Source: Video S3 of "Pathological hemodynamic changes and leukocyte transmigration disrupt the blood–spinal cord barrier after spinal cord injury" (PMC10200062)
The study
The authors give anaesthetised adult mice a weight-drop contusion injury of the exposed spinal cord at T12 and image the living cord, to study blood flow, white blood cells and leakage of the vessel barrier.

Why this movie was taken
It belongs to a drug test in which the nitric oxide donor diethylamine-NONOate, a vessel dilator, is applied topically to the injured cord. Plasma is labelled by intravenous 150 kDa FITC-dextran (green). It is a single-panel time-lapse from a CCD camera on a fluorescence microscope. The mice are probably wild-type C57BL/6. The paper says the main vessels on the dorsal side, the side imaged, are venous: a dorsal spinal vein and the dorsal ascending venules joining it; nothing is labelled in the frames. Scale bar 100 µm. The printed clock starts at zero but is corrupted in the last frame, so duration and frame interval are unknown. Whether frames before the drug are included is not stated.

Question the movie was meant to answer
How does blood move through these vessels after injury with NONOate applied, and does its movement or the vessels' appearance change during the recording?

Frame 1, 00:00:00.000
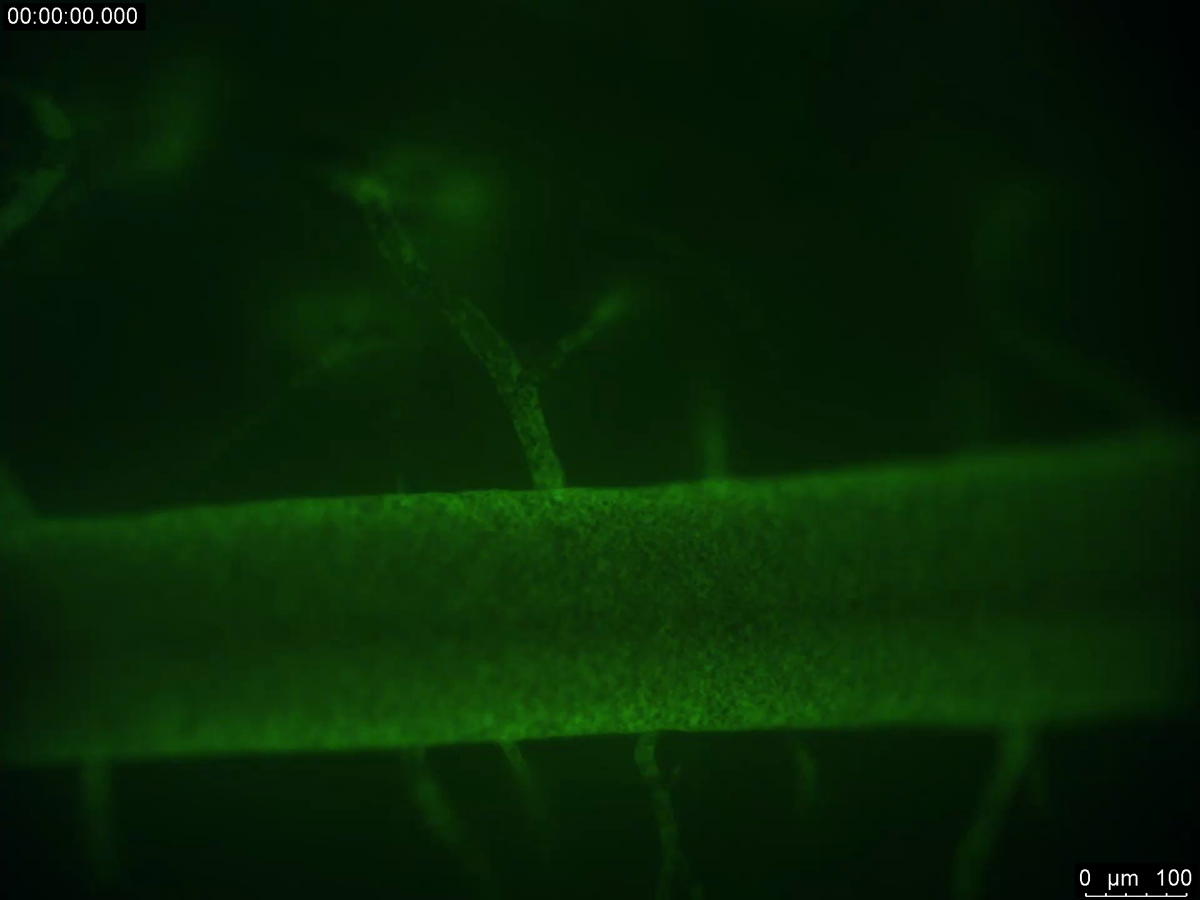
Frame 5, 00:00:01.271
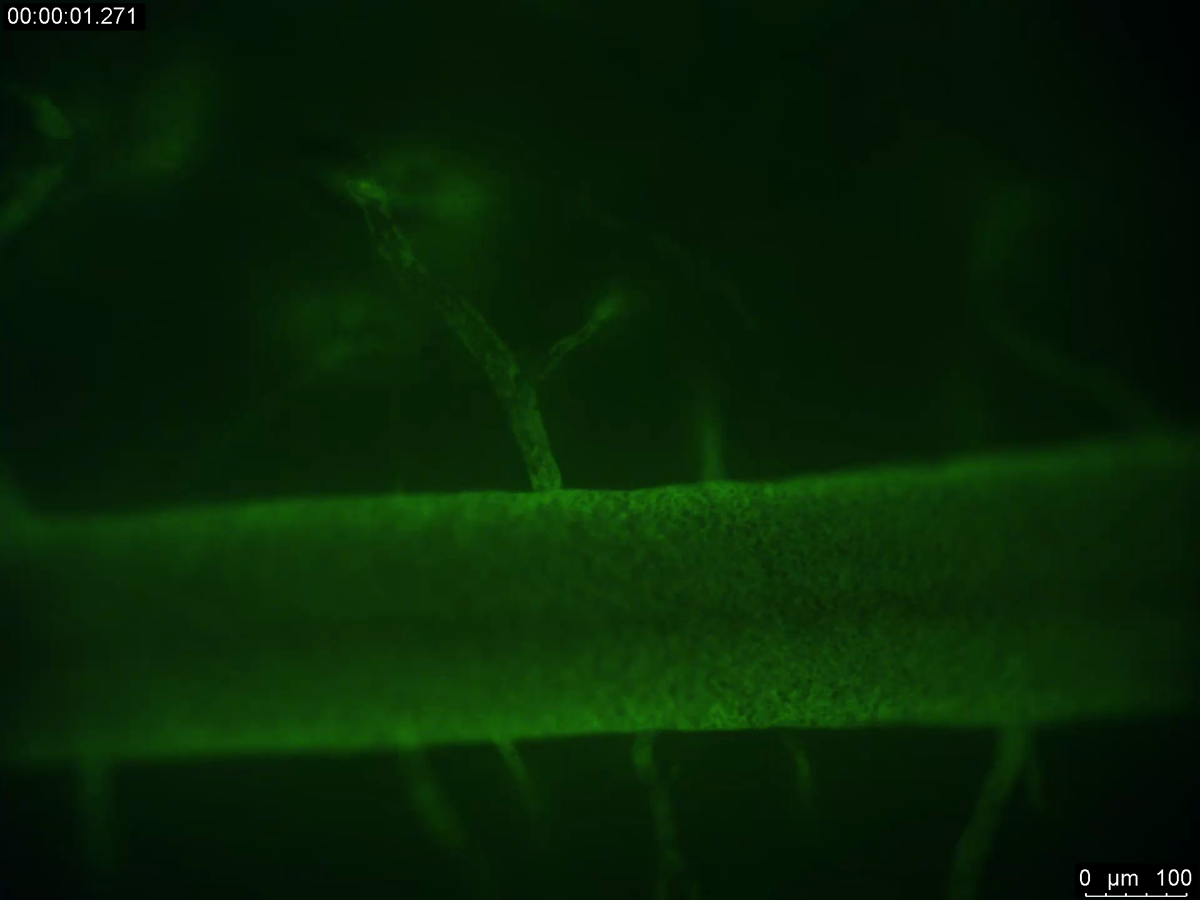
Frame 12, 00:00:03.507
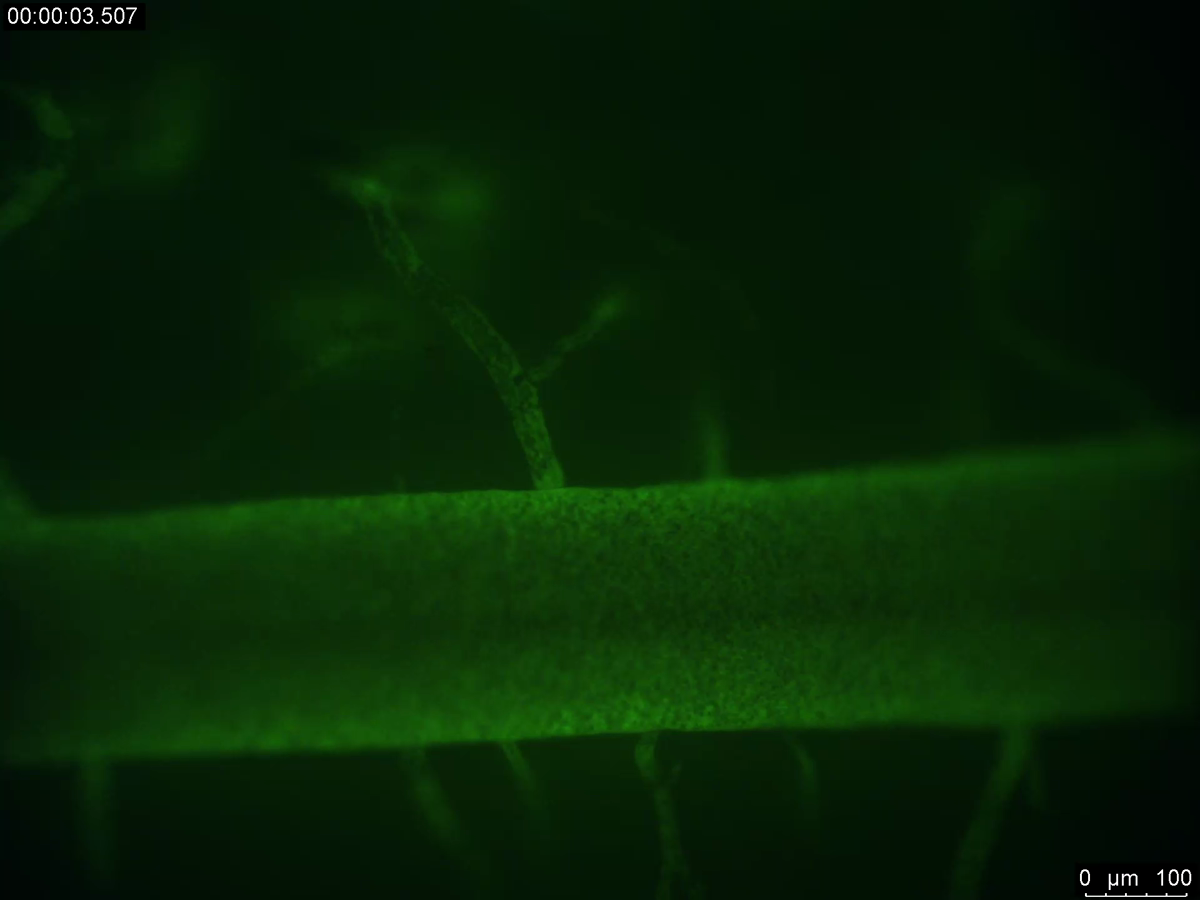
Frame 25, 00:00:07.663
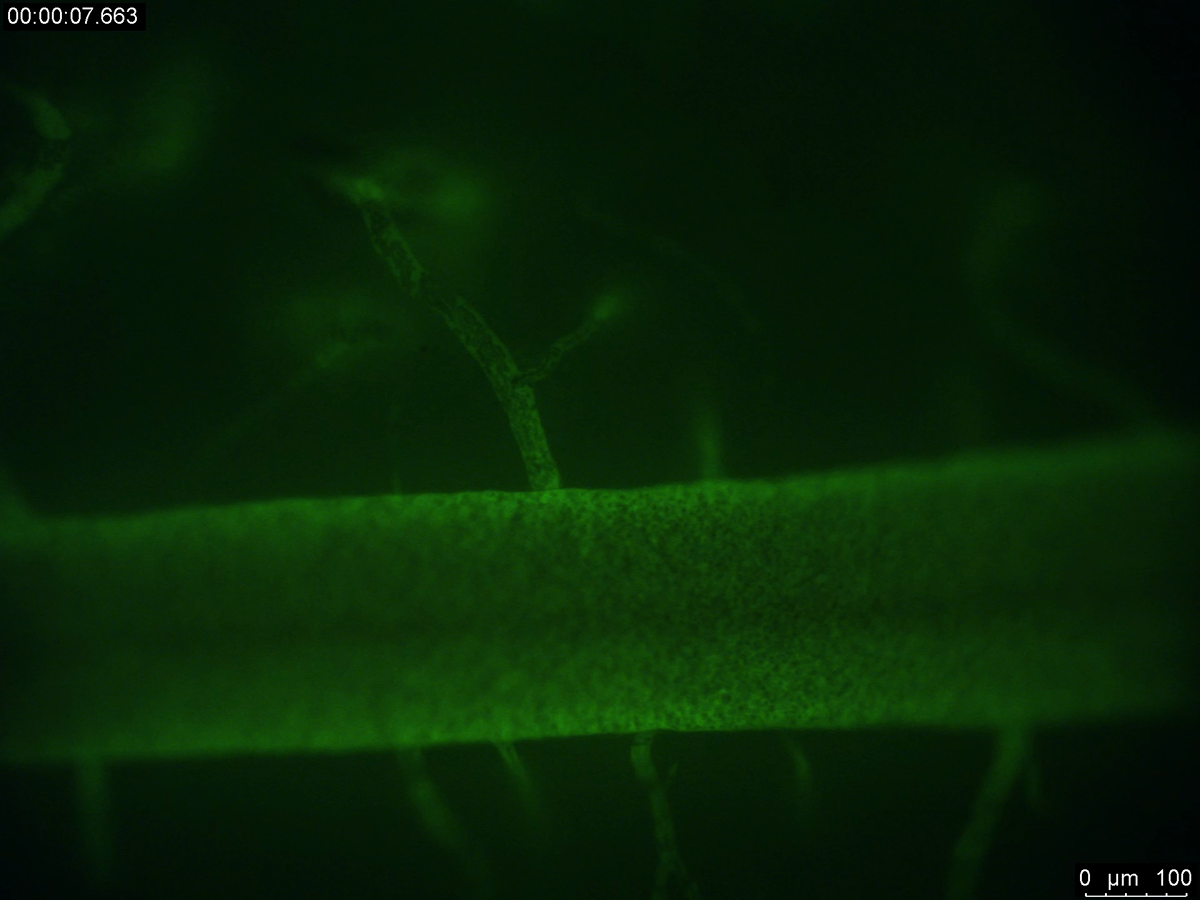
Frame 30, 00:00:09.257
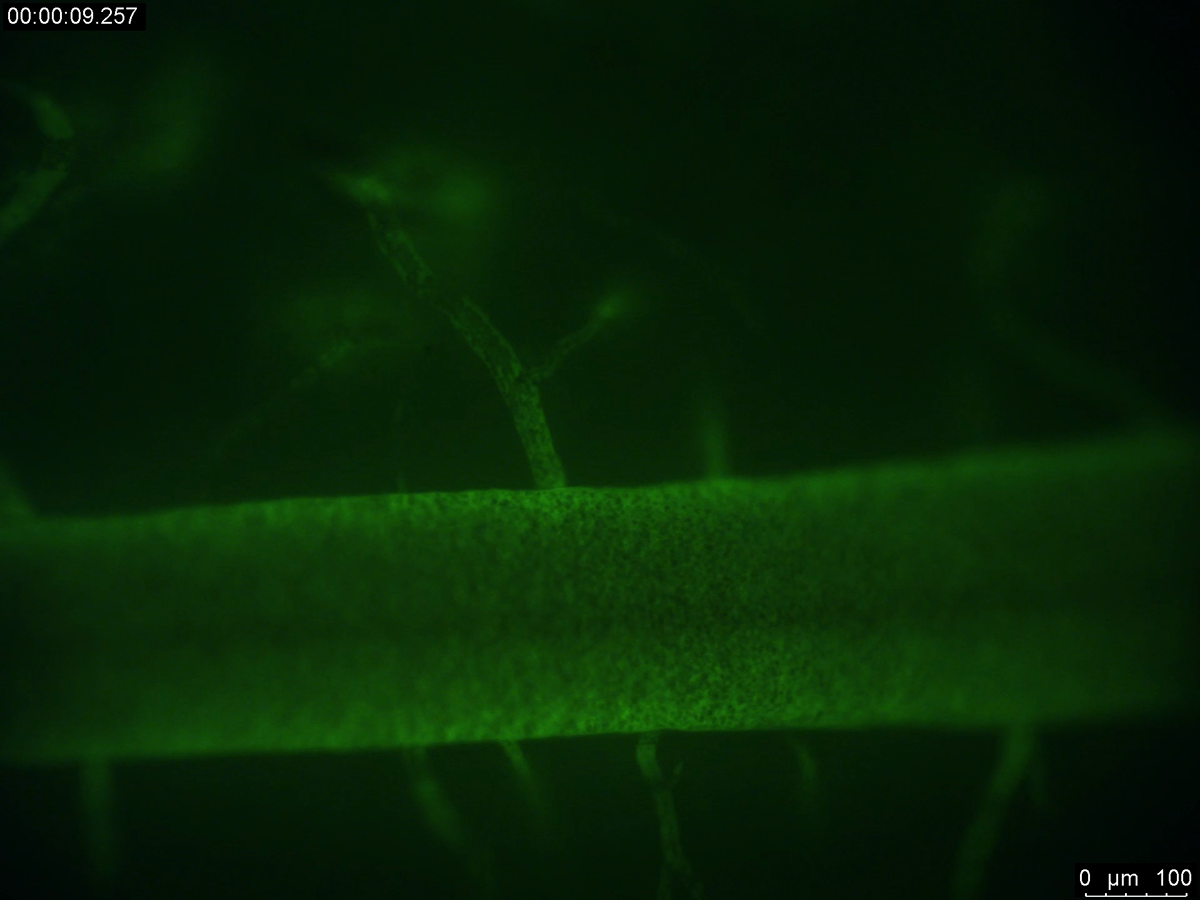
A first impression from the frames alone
A very wide, open vein with nearly stationary blood: a congested or underperfused venous bed rather than blocked vessels. Seen: the trunk, about 240-265 µm wide by the scale bar, and all its branches stay dextran-filled. Red cells creep at about 3 µm/s in the largest venule, and trunk cells move by tens of µm/s at most when they can be followed. Known: uninjured cord capillary cells average about 1 mm/s (cited in the notes). Inference: because the whole drainage tree is slow, not one branch, a shared cause is more likely than a local clot. Candidates are raised outflow pressure, low arterial pressure (injury, anaesthesia or the NO donor itself), or widespread upstream constriction. If the NO donor lowered systemic or inflow pressure, it could worsen drainage instead of rescuing it, but no pre-drug frames are identified.

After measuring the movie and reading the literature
Venules creep; calling the main vein stagnant is unproven
In this injured, drug-treated mouse spinal cord the four small veins that could be measured creep far slower than the paper's average, but blood in the large vein they join is rearranged within about a second, so that vein cannot be called stagnant or congested.

First, what cannot be tested: there is one NONOate movie, with no pre-drug frames, vehicle, pressure or arterial view. Neither cause nor drug effect can be decided.

The venules really are almost stopped. Of six tested, four could be measured and all four drain toward the trunk at 2-22 um/s; the largest creeps at about 2-3 um/s with the same speed at lags of one to ten frames. The other two were too blurred. The paper plots about 1.5 mm/s after the NO donor, with no mouse below about 0.85 mm/s by eye, and captions this movie 'partly slowed'. The example is far more extreme than its own graph. A fast hidden core is unlikely, because laminar flow would then carry wall-side cells at hundreds of um/s (inference).

The trunk is not so simple. Cells could be matched in 41 of 79 neighbouring frame pairs, at tens of um/s at most and in both directions. Matches come and go with a three-frame rhythm. I first read this as pulsing flow, but a focus test went against it: unmatched pairs have about twice the focus change, and 21 of 27 same-focus pairs match. So slow phases exist and the rhythm may be optical. Yet three frames later, with focus similar, only 9 of 61 pairs match and 2 of them well, while the large venule keeps its pattern. Trunk blood is therefore replaced or scrambled within about a second. Its net speed is unknown: even S1, whose trunk flow is visible at 43 ms (about 465 um/s in matched pairs), gives no match at 0.3 s.

The 'very wide' vein is ordinary and steady: 243-274 um here, 256-267 um in drug-free S1, about 230 um before injury in Fig. 5a. Width gives no support to a distended, congested bed, though it does not exclude an outflow block.

The best reading, about 0.4, is poor inflow to local venules with trunk blood moving from elsewhere. Outflow block and low systemic pressure (these mice average about 40 mmHg) remain live. The authors report the same kind of venule stasis without drug in Video S1; I could not confirm that stall independently, because my test does not separate S1 from flowing S2.

Nearest prior work is the source paper; the two other opened papers report mm/s flow. What is left is a caution: this movie does not represent the plotted velocities, and its trunk should not be called stagnant.

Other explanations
1. Raised outflow pressure or block of the whole bed (first reader), about 0.25. For: slow trunk pairs with both signs of shift (26 left, 13 right). Against: width constant and ordinary (S1 256-267 um, S2 273-347 um; pre-injury Fig. 5a about 230 um by eye). Width alone does not exclude an outflow block.

2. Systemic low pressure or a failing animal, about 0.25. For: mean pressure in these mice near 40 mmHg (Fig. S4g); jerk every ~10 frames would be 18/min if not aliased. Against: at that pressure the paper still reports mm/s; a normal breathing rate can alias to this. A drug-induced pressure fall is a special form; no data.

3. Near-wall creep hiding a fast venule core, about 0.05. Against: laminar flow at 1.5 mm/s in a ~30 um tube implies hundreds of um/s one cell from the wall (inference); creep is seen on axis and at both offsets.

4. Wrong clock or aliased speckle, about 0.05. Against: single features persist for tens of frames, same speed at several lags. The clock is not independently checkable.

Separate question, the trunk rhythm: focus change is a strong rival to stop-and-go flow. S1 supports the focus rival too: its match score varies at 1.58 and 3.16 Hz, the same as its tissue motion at 1.57 and 3.15 Hz.

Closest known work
PMC10200062 (source; opened) is nearest: same vessels and injury; brief dAV stasis without drug, and NONOate slowing to mm/s. Left as new: um/s creep in four venules in its own NONOate example, out of line with its plot.
PMC11014502 (opened, passages): uninjured mouse cord, capillary flow 1-2 mm/s, venule speed little dependent on diameter; stopped flow only after a deliberate clot.
PMC4437044 (opened, passages): hemisection, 10-20 um microvessels slow to 1075 um/s at 120 min without diameter change; milder.
PMC3118350, PMC7077429: search openings only.

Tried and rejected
Trunk 'pulses' as proven by missing matches: withdrawn, because missing matches go with focus change.
Independent proof of S1 venule stall: failed, test does not separate S1 from S2.
Drug widening of the trunk: no change, similar width in drug-free S1.
Acceleration at the start: compression.
Tissue motion as the whole cause of trunk shifts: correlation with walls only 0.18-0.26.
Fast trunk jumps by wide search at lags 1-3: none beyond 20 px above 0.45. Not decisive: in S1, whose trunk flow is visible at 43 ms, 0 of 76 pairs match at 0.3 s. Three weak same-focus matches at 71-90 px, both signs, occur at lag 3; treated as chance.
Horizontal smear of trunk cells: present in some frames, but some coincide with tissue jerks.
S2 trunk speed: not measurable.

